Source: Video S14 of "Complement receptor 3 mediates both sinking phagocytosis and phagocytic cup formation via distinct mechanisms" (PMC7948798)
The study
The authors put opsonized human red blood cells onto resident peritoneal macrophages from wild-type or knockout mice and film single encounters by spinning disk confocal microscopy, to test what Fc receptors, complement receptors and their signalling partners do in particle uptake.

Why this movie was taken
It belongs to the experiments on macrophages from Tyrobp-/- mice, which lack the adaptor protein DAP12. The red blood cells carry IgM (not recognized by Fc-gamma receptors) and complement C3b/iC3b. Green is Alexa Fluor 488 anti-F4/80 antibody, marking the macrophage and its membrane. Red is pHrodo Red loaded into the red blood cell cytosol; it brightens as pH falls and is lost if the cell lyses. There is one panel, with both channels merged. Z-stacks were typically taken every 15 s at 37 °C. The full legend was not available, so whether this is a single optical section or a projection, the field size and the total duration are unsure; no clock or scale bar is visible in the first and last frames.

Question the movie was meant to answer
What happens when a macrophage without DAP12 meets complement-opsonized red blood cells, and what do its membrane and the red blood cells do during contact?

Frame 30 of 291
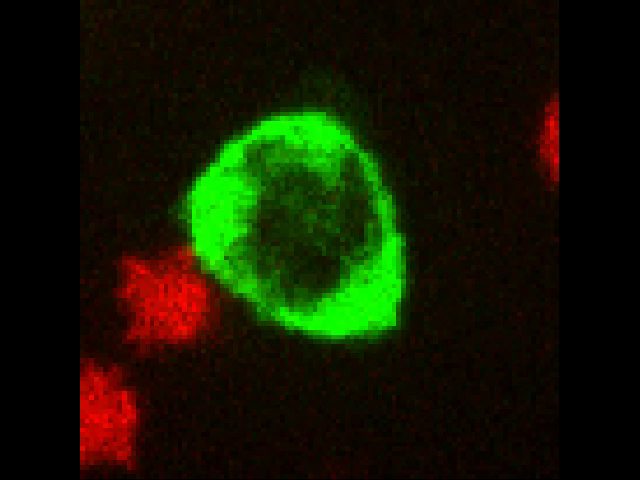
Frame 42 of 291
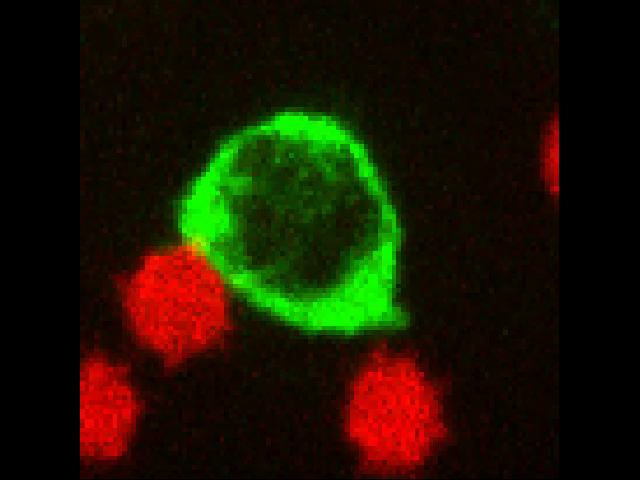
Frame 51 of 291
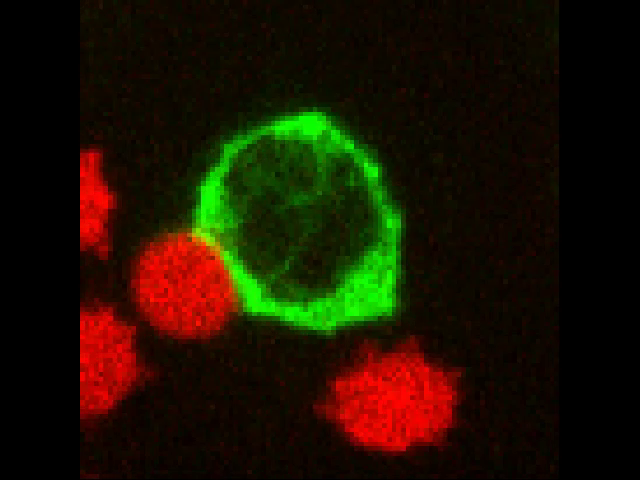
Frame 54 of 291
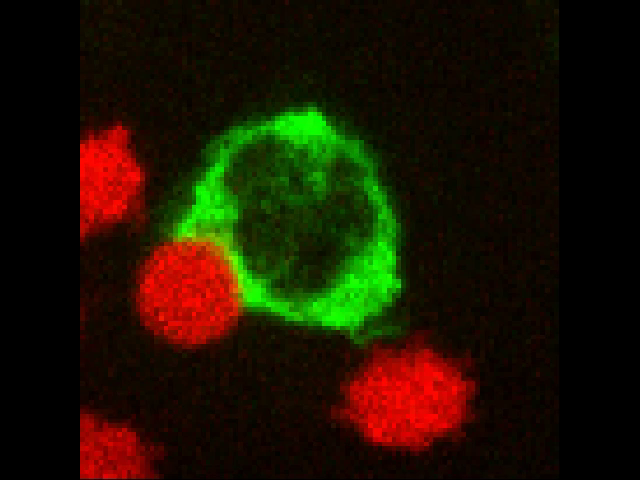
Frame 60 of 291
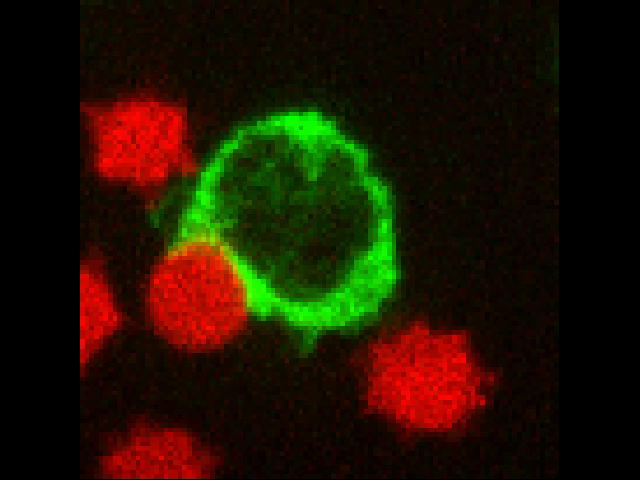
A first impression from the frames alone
Adhesion switches spiky red cells to smooth ones, and a cup follows within about a minute. Seen: the first prey is spiky at 30-34, partly rounded at 42 and smooth by 50-51, and its cup is present by 54. The second prey touches by spike tips for a long time, is still spiky at 123, is smooth by 135 and sits in a hollow by 144. Free cells in the same medium stay crenated to the end. The order sphering then cup repeats in two preys. Smoothing is not sufficient, because the lower cell is smooth and attached without a clear lasting cup. Inference: adhesion may raise red-cell tension, swell the cell or remove membrane. A tense sphere may give the macrophage a continuous iC3b surface to zipper along, so smoothing could be a mechanical checkpoint for cup initiation. Two events cannot prove causality.

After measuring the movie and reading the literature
Spiky red cells turn smooth when macrophages grip
All six spiky complement-coated red blood cells that we could follow while a mutant macrophage gripped them lost their spikes, usually after the grip had formed (five of six), but the wait before swallowing varied too much to call smoothing its trigger.

First, what could not be tested. No membrane dye or z-stacks were available, so red-cell surface area and volume are unknown; no wild-type movie was measured; CR3-null contacts exist only as figure panels. The cause of the change is therefore untested, and every statement below rests on six cells.

Human red cells in these assays are crenated: round bodies with short spikes. In Video S14 a DAP12-null macrophage grips two of them and they become smooth in section, as the first reader saw. Each image is repeated about three times and the legend gives 15 s per timepoint in one optical section, so three frames are one step.

Prey 1's roughness falls from 10% at contact (frame 30) to 1.5% at frame 51, and wrapping grows to 196° at frame 66. Prey 2 has a green contact patch at frames 120-129 while still spiky and is smooth at 135. Focus contributes: prey 2 is cut off-centre before that, and part of prey 1's first drop is height. The rest occurs at constant radius, and a free cell of that radius stays spiky.

Across four movies, 6 of 6 measurable gripped cells became smooth; in 5 of 6 broad contact was present while spikes remained. The sixth, S13 prey 1, was only weakly spiky and had a small contact. Two of 2 edge-touching cells stayed spiky, but one was watched for only about 2 min. Against a quick effect, prey 2 read 60-92° of contact for over two minutes without smoothing. The Syk-deficient and FcRγ/DAP12-null cases are one measured cell each.

The second step is weak. Wrapping follows within about a minute in 3 of 6 cells; in the others it takes from over a minute to several. In S13 prey 1 a hood rises as the spikes go. The main movie's lower cell is smooth and attached but stays outside. Smoothing therefore looks like a sign of grip rather than a timed trigger, although all 6 were smooth before deep uptake.

The inference, about 65%, is that adhesion uses up or alters spare membrane. Swelling remains possible: S13 prey 2's radius rises slightly. Fig. 9 hints at a need for CR3, no more.

Figs 7 and 8 picture the change without mention in the passages found. The nearest other paper opened, PMC12716991, links target tension to phagocytosis in other targets. Sphering of IgG-coated red cells by monocytes is, from memory, a 1967 result. This is a real observation of a known kind.

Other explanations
1. Optical height alone: about 3%. It affects prey 2 (about f72-120) and prey 1 before f39, but roughness falls at nearly constant equatorial radius in prey 1, S11, S9 and S13 prey 2, and free cells of that radius stay spiky.
2. Swelling, leak or early lysis: about 15%. For: S13 prey 2 radius drifts from about 3.0-3.1 to 3.1-3.25 µm around smoothing, and prey 1 section area reaches 36.9 µm2 after engulfment, though the cell is then flattened. Against: prey 1 section area at smoothing is 25.8-26.6 µm2, against about 28 for the free cell; S11 radius is constant; red dye is kept. One section cannot settle volume.
3. Membrane removal by the macrophage (nibbling, vesicles): about 12%, untestable with a cytosolic dye; overlaps with the favoured explanation.
4. Local chemistry near the macrophage: about 5%. Edge touchers beside the same macrophages stay spiky (2 of 2).
5. Smoothing is a checkpoint for the cup: about 15%, a claim about consequence, so not exclusive with the others. For: 6 of 6 were smooth before deep uptake. Against: delay from 0 to several minutes; S13 prey 1's hood rose while spikes were going; the main lower cell is smooth, attached and never engulfed.

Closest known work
Nearest opened: PMC7948798 (source, opened by search terms and figures): same movies; shows the shape change but does not report, time or score it in the passages found. Next, PMC12716991 (opened by search terms): higher target tension shifts macrophages from trogocytosis to phagocytosis; it uses antibody-coated nucleated cells and model vesicles, with tension set beforehand rather than changed by adhesion.
PMC8191298 (commentary, opened by search terms): hourglass squeezing and sinking; no spike loss in the passages returned.
PMC12869388 (abstract only): simulated engulfment of soft deformable targets.
PMC9284186 (abstract only): mechanical cycling makes red cells more spherical and triggers phagocytosis; sphering precedes macrophage contact.
From memory, not opened and not found in the search: LoBuglio, Cotran and Jandl, Science 1967, red cells coated with IgG, binding and sphering by mononuclear cells. It is a lead that makes the basic effect ordinary.
Left as new: the time course and order in six complement-coated cells, and single cases with Syk-deficient and FcRγ/DAP12-null macrophages.

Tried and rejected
Watershed solidity and circularity worked for isolated cells but merged touching cells (areas near 60 µm2), so the free-contour measure replaced them. Contour tracking of the left and lower cells in the main movie failed; main_free2 was seeded wrongly; the first S13 prey 2 seed missed and was redone. Height as a sufficient cause was rejected at near-constant radius. A fixed short delay to engulfment was rejected (3 of 6 within about a minute). Contact arc depends on the green threshold (70; 50-60 in dim cases), and blur makes a flat contact read about 80-100°, so it is not true area and values near 80° may overstate grip. Roughness is noisy: S11 tp26 2.5%, S9 tp21-22 2.3 then 3.1%, free cell down to 1.8%. S9 was printed only every fourth timepoint after tp31, so its 140° crossing lies in tp32-35.

